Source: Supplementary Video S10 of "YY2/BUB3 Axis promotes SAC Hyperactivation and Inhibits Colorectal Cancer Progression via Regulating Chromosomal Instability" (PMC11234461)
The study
The authors change the level of the transcription factor YY2 in HCT116 cells, a near-diploid human colorectal cancer line, and study mitosis, the spindle assembly checkpoint, chromosomal instability and cell survival.

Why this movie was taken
It belongs to an experiment combining loss of YY2 with reversine, a drug that inhibits the spindle assembly checkpoint. The cells are HCT116 with YY2 knocked out by CRISPR/Cas9 and treated with reversine (0.2 µM is the concentration given elsewhere in the paper). The methods say nuclei were stained with Hoechst 33342, a DNA dye; the signal is displayed in green, presumably a display colour. Single panel, live inverted fluorescence microscopy at 37 °C, one image every 5 min. The printed clock runs from 00:05 to 01:30, read as hours:minutes because this fits the 5 min interval. The file has 27 frames, of which about 18 are distinct. No scale bar is visible in the two frames checked.

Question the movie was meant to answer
How does division proceed, and how long does it take, in cells lacking YY2 and treated with reversine?

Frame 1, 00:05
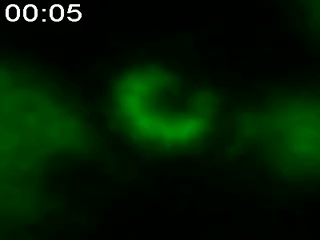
The system is a human colorectal cancer cell dividing its chromosomes. Normally, spindle microtubules capture each chromosome at its kinetochores, and any unattached kinetochore uses the kinase Mps1 to build a Mad2- and BubR1-containing inhibitor of APC/C-Cdc20. This is the spindle assembly checkpoint: it preserves securin and cyclin B, and so sister cohesion and the mitotic state, until all chromosomes are attached. Reversine inhibits Mps1, and these cells also lack YY2, whose influence on the checkpoint is under study. The experiment asks whether such a cell still waits to align its chromosomes, and how faithfully it divides them. Hoechst reports only DNA, so spindle and kinetochores must be inferred.

The central cell is already in mitosis: its chromatin is compact and brighter than the broad, dim, probably interphase nuclei beside it, and forms an open ring around a DNA-poor centre. In other human cells, prometaphase chromosomes gather in such a ring around the nascent spindle, so this is probably prometaphase, seen partly along the spindle axis. A curved metaphase plate or the crescent chromatin of early apoptosis could look similar; later alignment or separation would argue against death. Because mitotic entry preceded this frame, the clock alone cannot give total mitotic duration.

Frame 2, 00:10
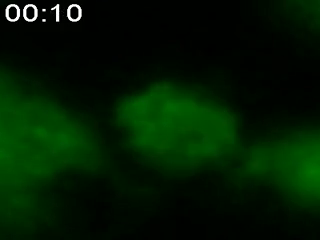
The chromosomes have not separated, but the ring has gone: the same DNA now fills a broad oval. Total Hoechst signal is unchanged within about 3% while the chromatin covers at least a quarter more area, so it looks dimmer because it is spread out, not because DNA was lost. Only slight darker patches remain inside, and the interior is about as even as in the neighbouring interphase nuclei.

Microtubule motors and growing kinetochore fibres could be drawing chromosomes into the ring's centre, which would fit continuing prometaphase, or a ring or plate could have turned toward the viewer. So even an oval would also suit a prophase nucleus, yet condensed prometaphase chromosomes do not normally loosen before anaphase, so one of the two appearances is probably misleading. The neighbouring nuclei also jumped, by different distances, so refocusing, handling or a longer gap than the clock shows may separate these two images.

No compact plate is visible, nor are there two sister masses. The intact DNA total and the absence of dense fragments weaken the apoptosis alternative. Checkpoint failure cannot yet be judged, because the informative moment is whether anaphase begins before alignment.

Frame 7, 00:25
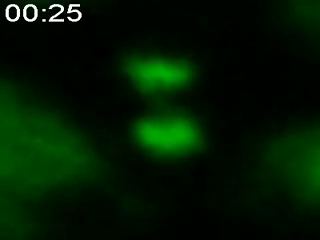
The cell has entered anaphase: separase has presumably cut cohesin after APC/C-Cdc20 destroyed securin, and the spindle has pulled the sister chromatids into two compact, roughly parallel masses. This argues strongly against apoptosis. The chromatin was still an oval at 00:15, about a fifth smaller and more mottled than at 00:10; by 00:20 it had rounded up at nearly the same area, with bright clumps around its edge. Its peak brightness rose at each step while total DNA signal stayed constant, as progressive compaction would give. Five minutes later the sisters lay about one set-length apart.

No edge-on metaphase plate was caught. Anaphase may have begun before full alignment, as Mps1 inhibition would allow, but the round mass at 00:20 could equally be a plate seen face-on or tilted before the spindle turned, and a plate could have formed between frames. The even oval could have been a prophase nucleus, which would make the passage to anaphase very short, but the condensed ring at 00:05 speaks against that.

Faint Hoechst signal links the two masses in a neck narrower than the sets themselves, perhaps lagging chromatids or a bridge left by uncorrected attachments, but it could also be out-of-focus light. Whether it persists should tell.

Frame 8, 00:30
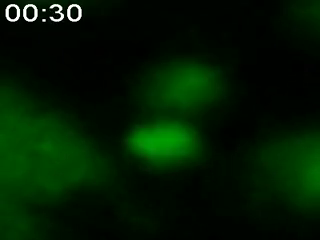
The cell is probably passing from anaphase into telophase. The two sister chromatin sets remain separate, but their centres are no farther apart in projection, so most visible poleward movement was finished by 00:25. The axis joining them has instead swung by roughly 30°. Cortical forces or the daughters shifting during cleavage could turn it, though Hoechst shows neither the cell edge nor a furrow.

One set is still a compact, bright bar, while its sister has become broad and dim. Because both sets were exposed to the same fall in Cdk1 activity, strongly unequal decondensation is unlikely; the dim set has more likely tilted or moved out of focus. That movement in depth could also hide further separation. Its dimness therefore cannot be read as DNA loss or unequal chromosome inheritance.

Only diffuse haze remains between the sets, with no distinct strand or isolated chromosome. This weakens the case for a large bridge, but defocus could conceal a thin one or a small laggard.

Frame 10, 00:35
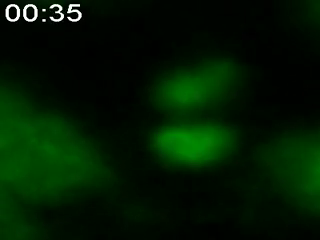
The daughters are probably progressing through telophase: with Cdk1 inactive, phosphatases would allow chromatin to loosen and nuclear envelopes to reform. In support, the set that was a compact bar is now broader, dimmer and slightly notched. Its sister remains dim, so the two now look more alike, although tilt or defocus could produce the same change, and Hoechst does not show the envelope.

The sister sets have not separated further in projection. The formerly bright set has slid sideways by nearly half its length until it lies opposite its sister, which swings their axis back by about 20° and undoes most of the previous turn. Such rocking would fit daughters shifting around an ingressing furrow or midbody, but cytokinesis itself is unseen.

The dimmer set now has a lobe angled away from its sister. This could be a tilted chromatin disc or poorly gathered chromosomes that will give a misshapen nucleus. It remains joined to the main mass, so it is not a micronucleus. Only faint haze lies between the sets, which further weakens the case for a large persistent bridge.

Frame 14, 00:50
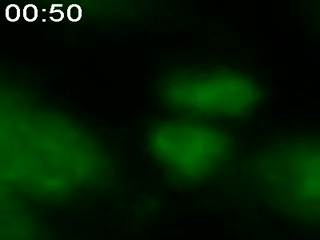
The two daughters are now rebuilding their nuclei, in late telophase or the start of G1. Loss of condensin activity and nuclear import into resealed envelopes probably let the chromatin swell. The previously compact sister has steadily dimmed and grown about a third deeper along the division axis, a better sign of decondensation than defocus alone because its internal texture stays visible. The two sisters are now similarly bright, so the earlier mismatch was probably focus or tilt rather than unequal DNA.

The other sister's lobe was real: a shallow cleft divided it into two lobes at 00:45, then partly filled by 00:50. Both nuclei remain irregular, one elongated, the other tapering away from its sister. Poorly gathered chromosomes could cause this, but young nuclei are often lobed, so it does not prove missegregation.

The nuclei have slid sideways past each other and ended little farther apart, probably as the daughters settle and flatten. A faint narrow neck between them at 00:40 was gone at 00:45, when the gap was darkest. It filled with broad haze again at 00:50 as the nuclei drew closer, so overlapping out-of-focus light is likelier than a lasting bridge. No separate micronucleus is seen.

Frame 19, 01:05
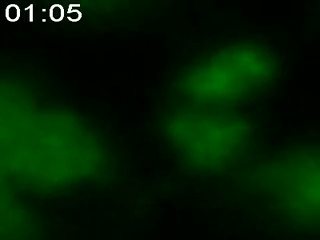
The daughters are probably in early G1, still loosening their chromatin and repositioning as they spread after division. The nucleus that tapers away from its sister has dimmed gradually and is perhaps slightly wider, consistent with further decondensation, though defocus could contribute. A small brighter spot marks one of its corners, clearest at 01:00 and fainter now. Its sister has turned steadily by about 25° while remaining elongated, and now shows two brighter chromatin regions. These could be uneven decondensation or two lobes of one nucleus; they remain joined, so they are not evidence of a micronucleus.

Both nuclei have moved together, while the neighbouring nuclei moved less and in different directions, so the pair itself moved. Their centres have separated only slightly. Cells still tethered by a midbody could travel this way, but so could neighbours that merely adhere, and Hoechst shows neither.

Faint haze lies in the gap, without a resolved DNA bridge. Both nuclei remain irregular, but apparent brightness and shape cannot show whether each inherited a complete chromosome set.

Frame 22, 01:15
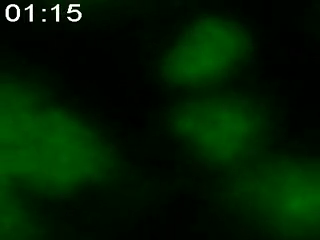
The daughters are probably continuing early G1 nuclear remodelling, with chromatin loosening as import expands the nuclei. The elongated nucleus lost its two brighter regions within five minutes and is now a smoother, broader oval with no cleft. This favours one nucleus decondensing unevenly over two separate lobes, although so abrupt a change could partly reflect tilt or focus.

Its sister still tapers away from it and has stayed irregular. The small brighter spot at its corner persists, as at 01:00, and now stands out beside a slightly darker interior. A spot that lasts this long is more likely a dense chromatin patch or folded edge than a flicker, and the dark area might be a re-forming nucleolus, which excludes DNA, or a shallow fold. The spot remains continuous with the nucleus, so it cannot be called a micronucleus.

The nuclei moved about a fifth farther apart, all of it by 01:10, then slid past each other in opposite directions; over the ten minutes their axis turned by roughly 25°. The cells are probably still spreading and rearranging beside each other. Only weak haze lies between them, again without a resolved DNA bridge, but a thin one could escape detection.

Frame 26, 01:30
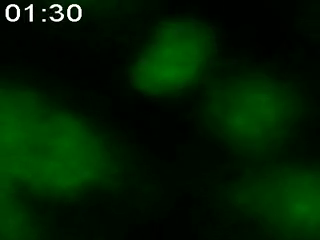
The daughters are moving apart, probably as separate early-G1 cells, each with its own nucleus. Their axis swings by about 45°, mostly between 01:20 and 01:25, while their centres move about a quarter farther apart, mostly after 01:20. Spreading and crawling probably drive this. A midbody could still tether them, but the gap shows no stretched DNA strand, which further weakens the case for a substantial bridge.

The tapering nucleus has rounded, consistent with continued expansion, although it is also dimmer and blurrier. Its sister is sharper and brighter, yet their combined signal has not fallen and the share in each has shifted during the movie, so a focus difference is likelier than unequal DNA. The corner spot and dark interior disappeared by 01:20; further decondensation could have removed them, or loss of focus could hide them.

Overall, by the printed clock this cell reached anaphase within 20 minutes of the first frame and formed two viable-looking nuclei, without arrest or visible death. That fits a weakened checkpoint, but unseen mitotic entry leaves the full duration unknown, and one cell cannot separate the effect of YY2 loss from that of reversine; small chromosome-number errors would be invisible.

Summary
In mitosis, spindle microtubules attach to kinetochores while the checkpoint delays APC/C-Cdc20. Once that brake lifts, separase cuts cohesin and the sister chromatids part. Reversine blocks Mps1, which normally starts the checkpoint signal. At 00:05 the chromatin of this YY2-deficient cell formed an open ring, probably prometaphase. At 00:10 the same amount of DNA filled a broad, even oval, leaving late prophase possible. The oval had shrunk by about a fifth at 00:15 and rounded into a clumpy mass by 00:20. By 00:25 the cell was in anaphase, with two compact sister masses and no edge-on metaphase plate seen beforehand. From 00:30 to 00:50 the daughters probably passed through telophase: their chromatin broadened and dimmed, as expected when condensation reverses and nuclei reform. One developed a cleft at 00:45 that later filled. From about 01:05 they were probably in early G1, remodelling irregular nuclei. By 01:30 one nucleus was rounder and the two were clearly farther apart. No arrest, death, lasting bridge or micronucleus was visible, and total DNA signal stayed nearly constant.

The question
The movie answers partly. Division proceeds to two separate nuclei. By the clock, anaphase begins between 00:20 and 00:25, 15–20 minutes after the first frame, and nuclear reformation is well advanced by 00:50. Because the chromatin was already condensed at 00:05, this is only a minimum for mitotic entry to anaphase; neighbouring nuclei also jump between 00:05 and 00:10, so that interval may be longer than printed. The study's companion movies also start from condensed, unaligned chromosomes at 00:05. There, a wild-type cell holds a plate from at least 00:20 to 00:45 and is in anaphase by 00:50, while an untreated YY2-knockout cell parts its chromatids between 00:25 and 00:30. This cell is therefore much faster than the wild-type one but only slightly faster than the knockout one, within what sampling and unknown entry times allow. The direction fits other work, in which depleting Mps1 shortened mitosis in tetraploid HCT116 cells from about 46 to 33 minutes (PMC4808040). No plate was seen, but in the untreated knockout cell a plate at 00:20 looked broad again just before anaphase, so tilt could hide one here. One cell per condition, and no reversine-only movie, cannot show whether the two perturbations combine. Hoechst cannot reveal small chromosome-number errors.

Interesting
First, the sister sets separated fairly cleanly despite no visible plate. A faint neck joined them at 00:25 and again at 00:40 but was absent at 00:45. Either most chromosomes attached correctly very quickly, or an unseen tilted plate had formed, or errors were too small to resolve. Confidence is low. Imaging labelled histone and centromeres in three dimensions every 30–60 seconds, then counting chromosomes in both daughters, would decide.

Second, one daughter set was lobed at 00:35 and cleft at 00:45, then became smoother by 01:15. Incomplete gathering of chromosomes before envelope closure could cause this, as could normal nuclear reformation. I am fairly sure of the shape, unsure of its cause. Lamin and BAF (a protein that cross-bridges chromosomes as the envelope reforms; PMC11835388) could be followed and compared with control cells.

Third, at the first anaphase frame the sister centres lay only about one set-length apart and gained nothing by 00:35. In the companion wild-type and untreated knockout cells, and in a reversine-treated cell with extra YY2, they lay about 1.7–2.2 set-lengths apart at the first anaphase frame. Here they separated later in two steps, by about a fifth at 01:05–01:10 and again at 01:20–01:30, the second with a large turn of their axis. This could mean short spindle elongation, followed by crawling or release from a midbody, or simply a spindle tilted in depth. Confidence in the mechanism is low. Labelled tubulin, membrane and midbody markers, in three dimensions, would test it.

